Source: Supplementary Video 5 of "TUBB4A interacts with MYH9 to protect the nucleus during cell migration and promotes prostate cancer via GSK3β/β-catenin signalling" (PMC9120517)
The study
The authors remove TUBB4A from human prostate cancer cell lines with CRISPR/Cas9, compare knockout with scramble control cells, and test growth, migration, DNA damage and tumour formation.

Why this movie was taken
It is the scramble control (TUBB4A not targeted) in a two-dimensional scratch migration assay of DU145 cells; Videos 6 and 7 show two TUBB4A knockout lines in the same assay. Cells were in a 6-well plate at 37°C, 5% CO2, on an automated Lionheart FX live-cell imager. Single panel, greyscale; no fluorescent marker is mentioned, and the contrast method is not stated. The dark vertical band is the scratch. The yellow line appears to be a software outline of the cell-covered area; the paper does not explain it. The printed clock runs from 0:00 to 24:00 (hours:minutes); 26 frames, so about 1 h apart. Scale bar 1000 µm.

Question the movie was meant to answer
How do control DU145 cells behave at the edges of a scratch over 24 h, and does the width of the cell-free gap change?

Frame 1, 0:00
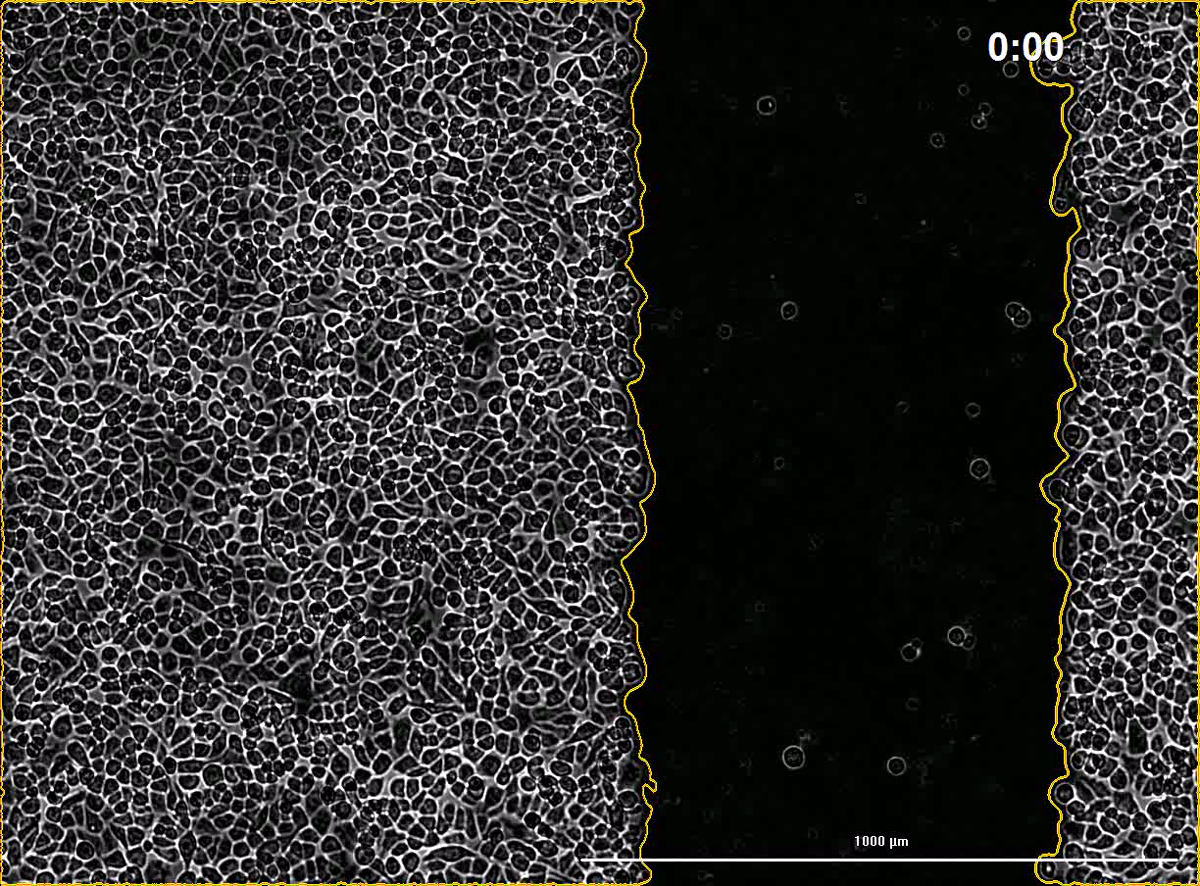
These DU145 cells, an epithelial-like line derived from a prostate cancer brain metastasis, form a crowded sheet that has just been split by a scratch. In such sheets, cadherin junctions couple neighbours while integrins grip the substrate. Losing neighbours on one side normally frees edge cells to polarise: Rac-driven actin pushes out lamellipodia, myosin pulls the body forward, and microtubules help hold direction by delivering membrane and turning over adhesions. TUBB4A is one β-tubulin isotype in those microtubules, and it is untargeted here, so this sheet sets the baseline for the knockouts. Division can also help fill a gap, so closure over 24 h is not purely a measure of migration.

At 0:00 the cells have not visibly responded. Those in the sheet are packed into a cobblestone of small polygonal and rounded bodies, some in tight clusters, with little free substrate between them. Both margins are fairly straight and only shallowly scalloped, and the cells along them are compact, without obvious broad lamellipodia or leader cells, though fine protrusions could escape this magnification. About 700 µm of nearly bare substrate separates the two fronts. The few round, isolated cells within it are probably loosened by the scratch and either floating or weakly attached.

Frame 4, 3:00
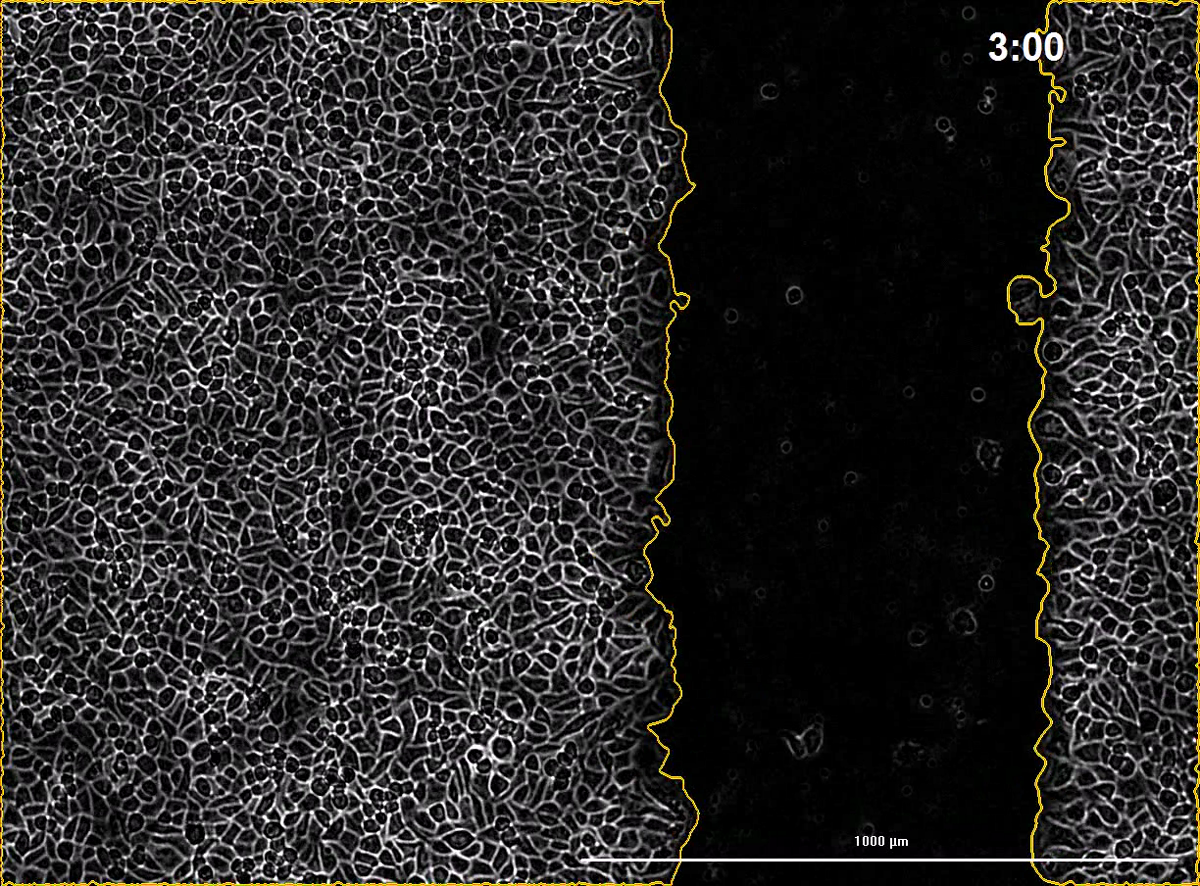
The freed edge cells have begun to convert open space into movement, and they do it first by spreading. The gap narrows from about 705 to 620 µm, roughly 14 µm/h per front after allowing for a small shift of the field. In the first hour the fronts gain about 12 µm each while cells 50-120 µm behind stay put; by the third hour those follow at about 3-5 µm/h, and cells more than 200 µm back show no net drift. Edge cells become flatter, lower in contrast and stretched toward the gap. This order fits Rac-driven lamellipodia extending first and pulling followers through junctions, rather than the whole crowded sheet pushing outward, although actin and junctions are unlabelled and edge rows could still relax locally.

The isolated cells in the gap are attached and alive: several flatten, and one divides, round until 1:00, a doublet at 2:00 and two spreading daughters at 3:00. A second pair, already a doublet at 0:00, flattens and is reached by the right-hand front, so outlined area slightly overstates sheet advance.

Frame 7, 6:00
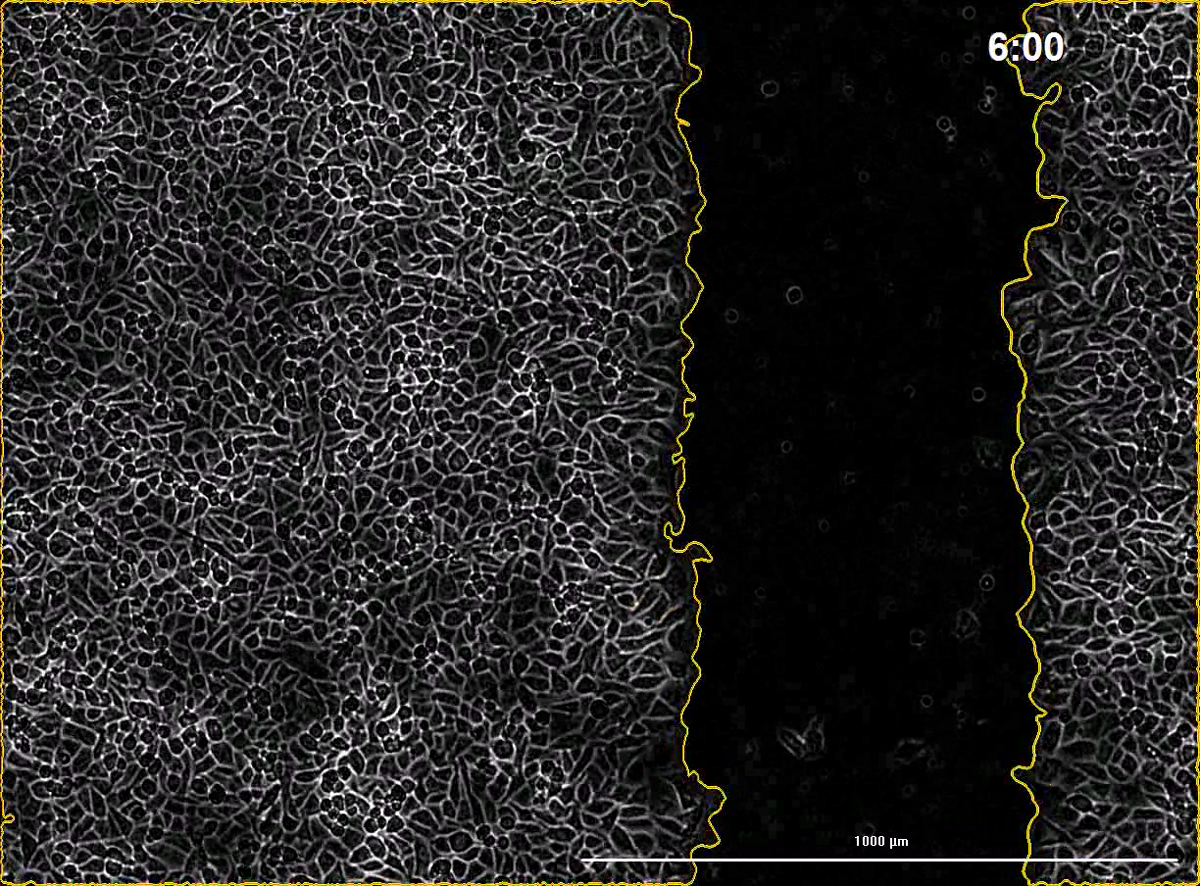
The sheet advances cohesively, and orientation toward the gap now reaches several rows behind both margins, fading to none beyond about 200 µm. The gap narrows from about 620 to 565 µm, roughly 10 µm/h per front, while cells 50-120 µm behind move at about 3-5 µm/h and the deeper sheet shows no net drift. The margin is therefore gaining ground partly by stretching: edge cells look visibly larger, and their density has fallen by roughly a fifth to a quarter since 0:00 while the interior's has not. Followers are probably polarising under junctional tension from the cells ahead; a push from deep crowding should have displaced deep cells too.

A pair of touching round cells appears just behind the right-hand front at 5:00 and separates into two by 6:00, probably a division in the advancing margin.

Neighbours on the right-hand margin have caught up with the pair met at 3:00, now absorbed into a broad bulge. No front cells break away. The spread cells still in the gap, including the two daughters, change shape but barely travel, so attachment alone does not give them the sheet's persistent direction.

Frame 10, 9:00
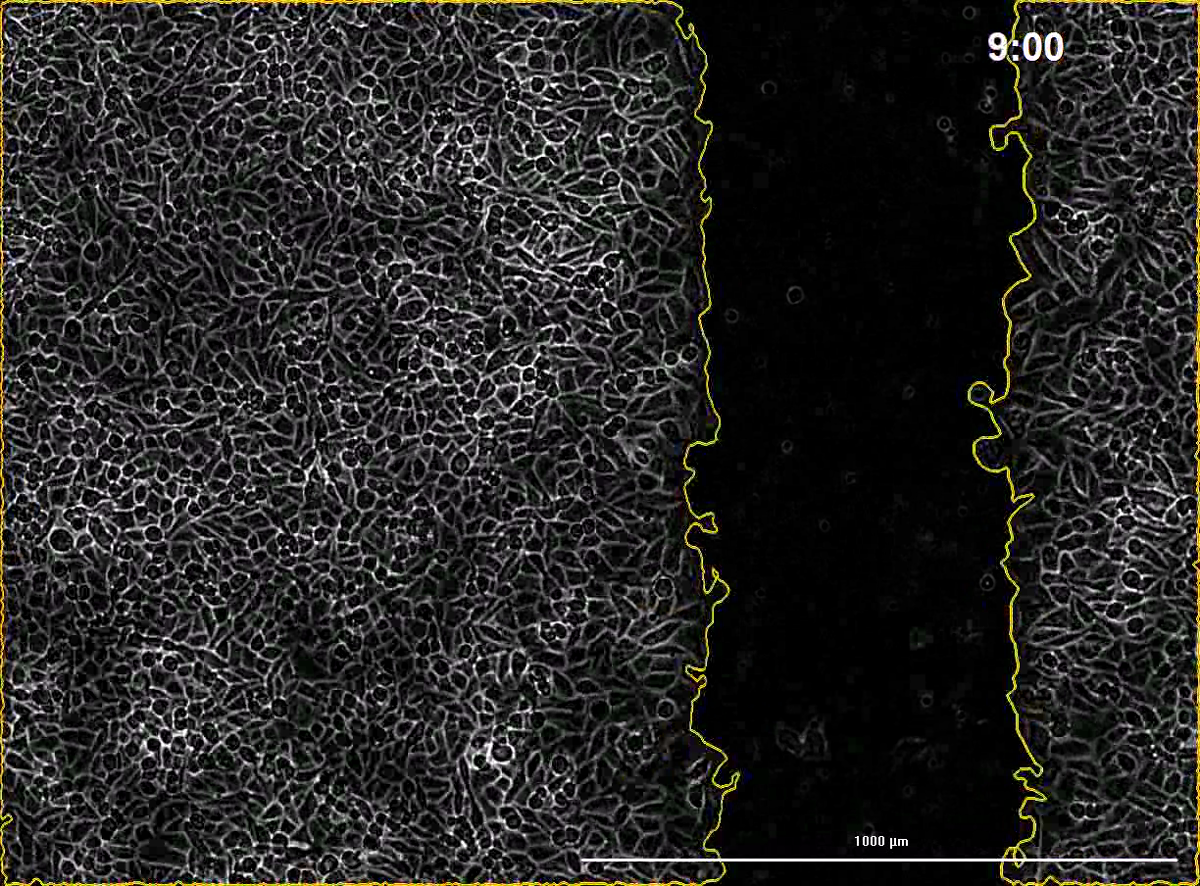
The sheet keeps closing the gap collectively, and rows behind the edge are now joining in. The gap shrinks from about 565 to 515 µm, roughly 8 µm/h per front; cells 50-120 µm back move at about 3-5 µm/h, those near 150 µm now creep forward too, and the deeper sheet still shows no net drift. Orientation toward the gap is now strongest a few rows back and is fading in the outermost left-hand row. This suggests recruitment spreading inward from the free edge, as tension passed through junctions would produce, rather than pressure from behind. None breaks away.

Cells in the mobile margin divide while it advances. Just behind the left-hand edge one cell rounds up at 8:00 and is two separate round cells at 9:00; a little deeper, an elongated cell rounds by 7:00-8:00 and becomes a doublet at 9:00. Closure is therefore not migration alone, although a few divisions cannot show how much they add.

The right-hand front reaches two more isolated bodies, which barely move themselves, so its outline bulges around them. Many round bodies in the gap keep the same place and shape and are probably debris or inert cells.

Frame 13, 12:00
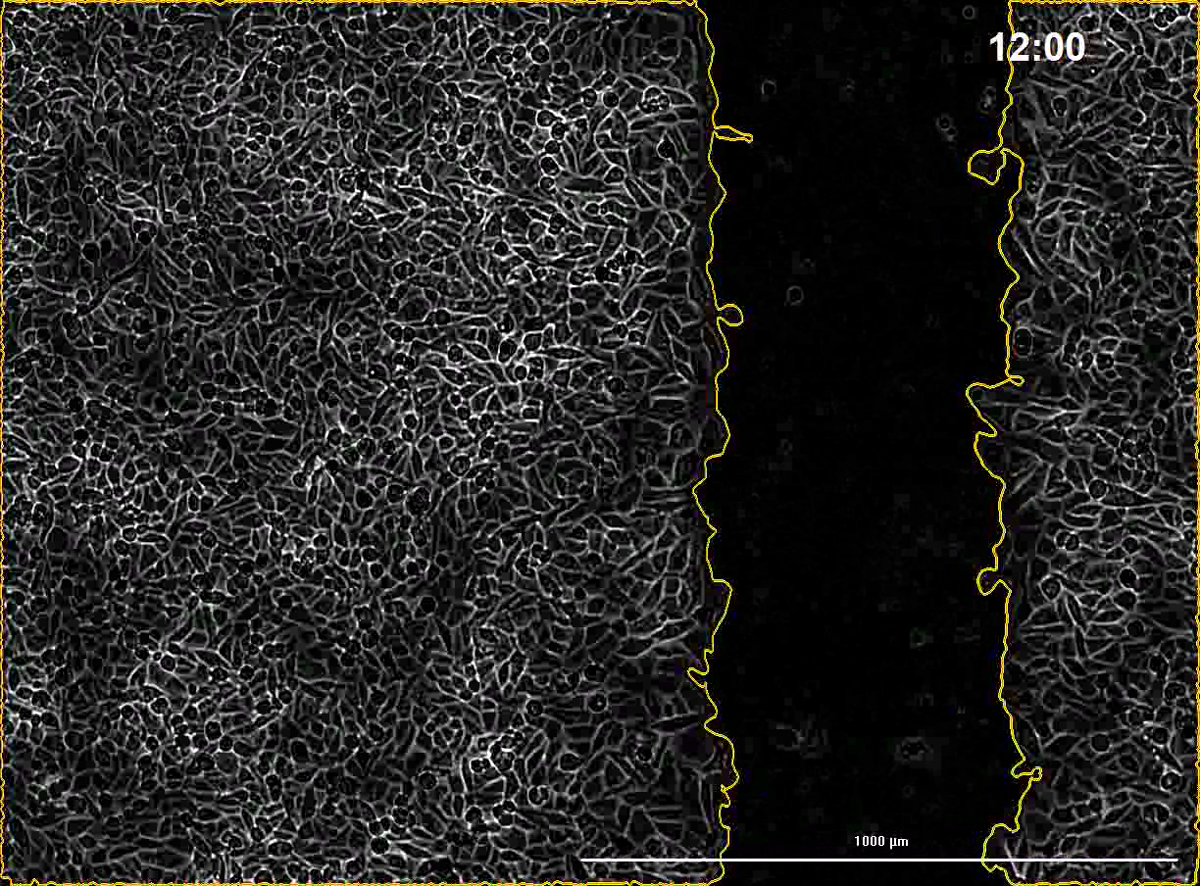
The sheet is still closing the gap as a cohesive collective, but more slowly. The gap narrows from about 515 to 480 µm, roughly 6 µm/h per front. Cells 50-120 µm behind now move at about 3-5 µm/h, nearly as fast as the front itself, so the margin is travelling more as a band and gaining less by stretching. The slowing therefore fits edge cells having largely finished spreading, leaving crawling by the band; fading traction at the front would also fit. Beyond about 200-300 µm cells jostle in place without net drift.

Rows behind both margins remain stretched toward the gap, most strongly behind the right-hand bulge. The outermost left-hand row has changed: its cells no longer point into the gap, and by 11:00-12:00 some lie along the margin. Orientation thus persists in the followers while the cells with free edges are losing it, which could reflect weaker protrusion or tension along the edge, though neither is labelled.

Both fronts reach stationary bodies that now bulge their outlines. Other projections come and go hourly, so they are not evidence of leader cells.

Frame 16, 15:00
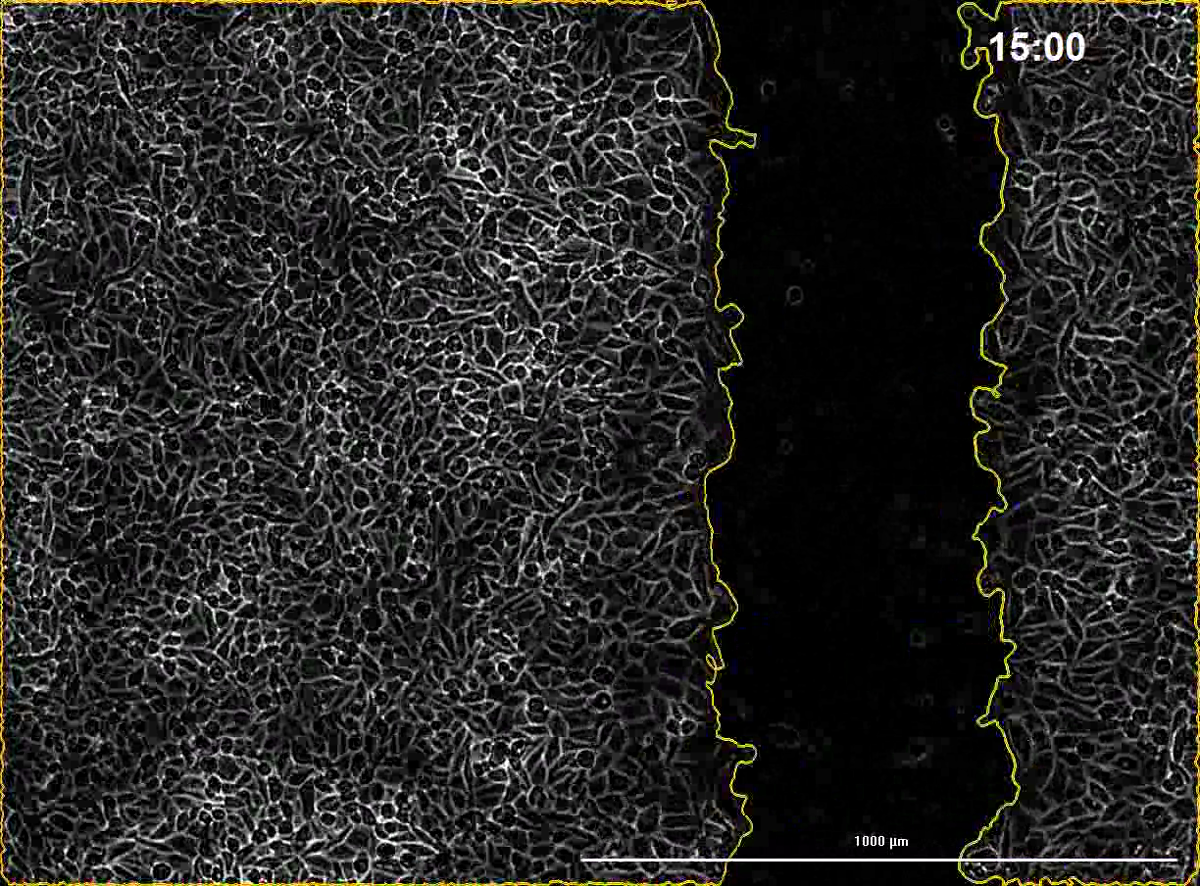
The sheet keeps closing the gap as a slow collective: it narrows from about 480 to 455 µm, roughly 4 µm/h per front, close to outline error. Cells 50-120 µm behind move at about the same rate, so the front and its followers now advance together as a band of large, spread cells. Deeper cells jostle in place without net drift, which argues against pressure from the interior and for crawling confined to the margin, with drag from the stationary sheet a possible brake.

The right-hand front gains slightly more, partly because its outline now includes stationary bodies it has reached.

Orientation toward the gap persists in rows roughly 75-200 µm behind both margins, but the outermost rows have largely lost it, now on the right as well as the left. The followers may stay polarised while the edge cells themselves pull less directly into the gap.

Just behind the left-hand margin a pair of round, touching cells appears at 14:00 and begins to flatten by 15:00, probably daughters, though the round mother was not caught. Larger edge projections vanish within an hour or two, and no lasting leader cells emerge.

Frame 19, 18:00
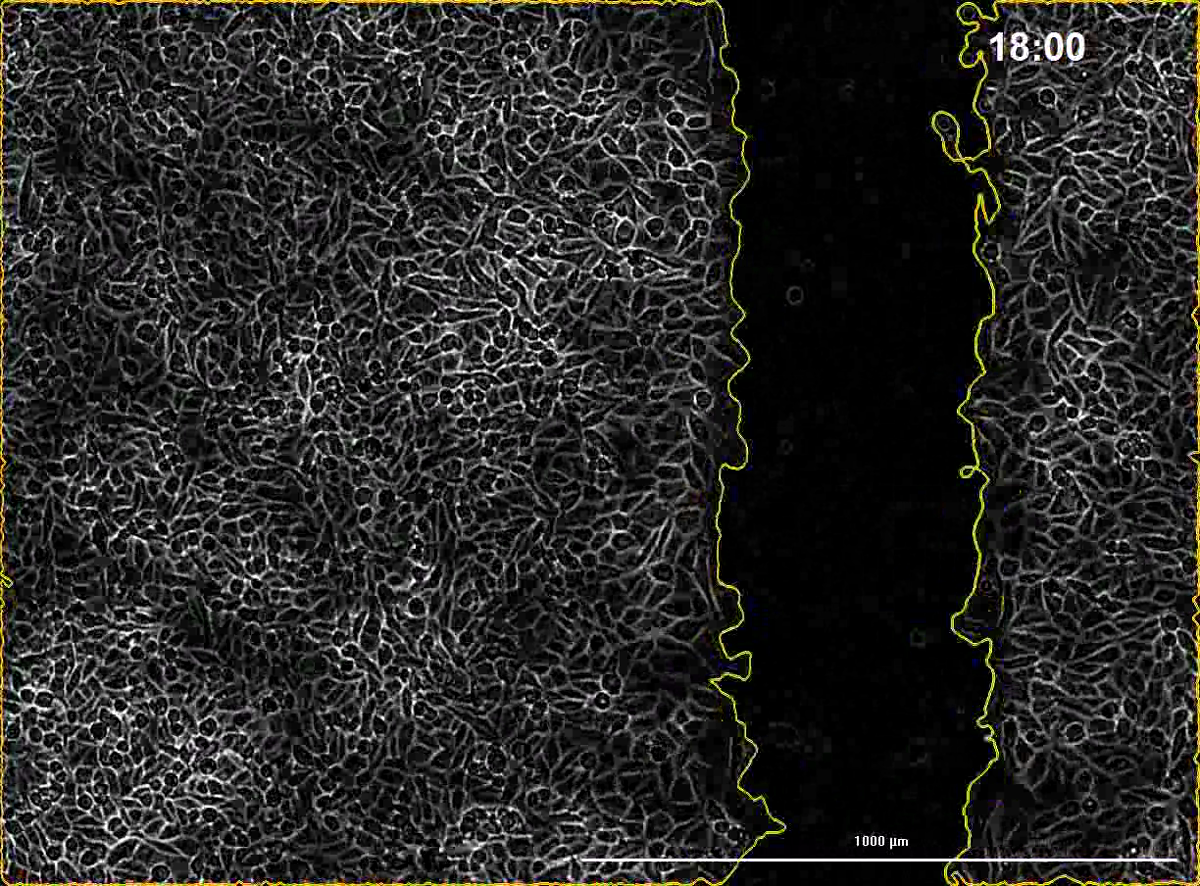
The sheet is still closing the gap as one cohesive collective. The gap narrows from about 455 to 405 µm, roughly 8 µm/h per front and shared fairly evenly; averaged with the previous interval this is about 6 µm/h, so the apparent rise may be outline error. Debris in the gap keeps its place, so the advance is real. Cells 50-120 µm behind move at about 2-3 µm/h and the deep sheet shows no net drift, so movement remains a property of the margin.

The advance is uneven. In one shallow recess of the left-hand front, spindle-shaped cells lie along the margin instead of pointing into the gap, and this stretch gains less than its neighbours. In other epithelia, concave edges tend to move by purse-string contraction and convex edges by crawling [PMC12527913]; a similar switch is possible here, but without labelled actin or adhesions it is a guess.

Deep in the left-hand sheet cell borders stand out more strongly from 16:00-17:00, but cell density there hardly changes, so this is not evidence of renewed crowding. About 300 µm behind the left-hand front, one round cell at 17:00 looks double at 18:00, possibly a division.

One pointed projection on the left-hand front is too recent to call a leader. The right-hand outline loops around a body that has not moved, so that loop is not migration.

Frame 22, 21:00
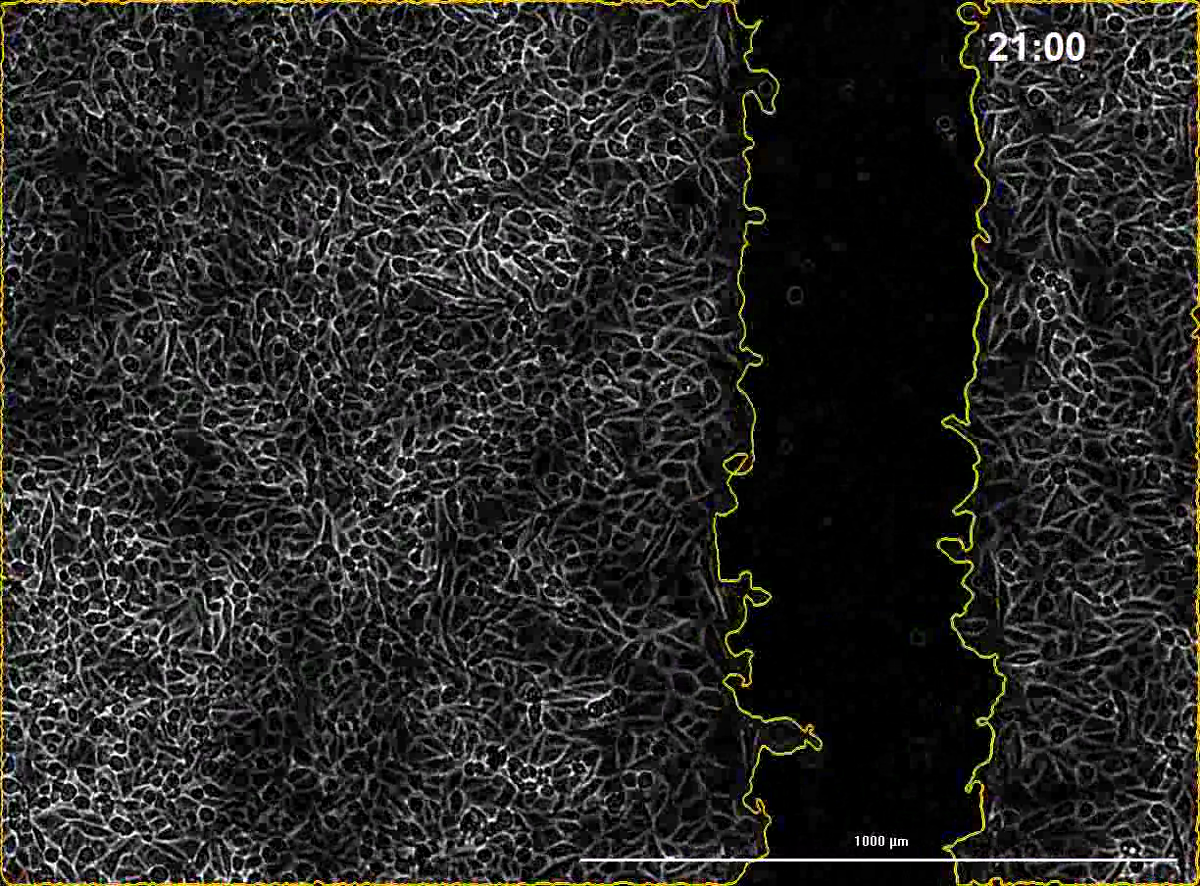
The sheet keeps closing the gap collectively, but slowly: it narrows from about 405 to 385 µm, roughly 3 µm/h per front, with debris fixed in place. Averaged with the preceding interval, this continues a plateau near 5-6 µm/h since 9:00 rather than renewed acceleration. Cells 50-120 µm behind creep at about 2-3 µm/h and the deep sheet shows no net drift. Rows behind the margins still tend to point toward the gap, but the outermost cells do not, so weak protrusion at the edge could limit speed, as could drag from followers.

Progress is uneven. The left-hand recess, edged by spindle cells lying along the margin, does not move while its neighbours gain, which fits a stretch held by tangential tension or on poor substrate. The pointed projection from 18:00 is gone by 20:00, so it was not a leader. The new projection nearby runs out to the two spread daughters of the cell that divided in the gap at 2:00, so it marks contact with cells already there rather than a leader cell.

The mobile margin still proliferates: behind the left-hand front one cell rounds up at 20:00 and is two daughters at 21:00. Round cells also cluster behind the right-hand margin. Deep on the left, cell density is unchanged, so crowding there is not increasing.

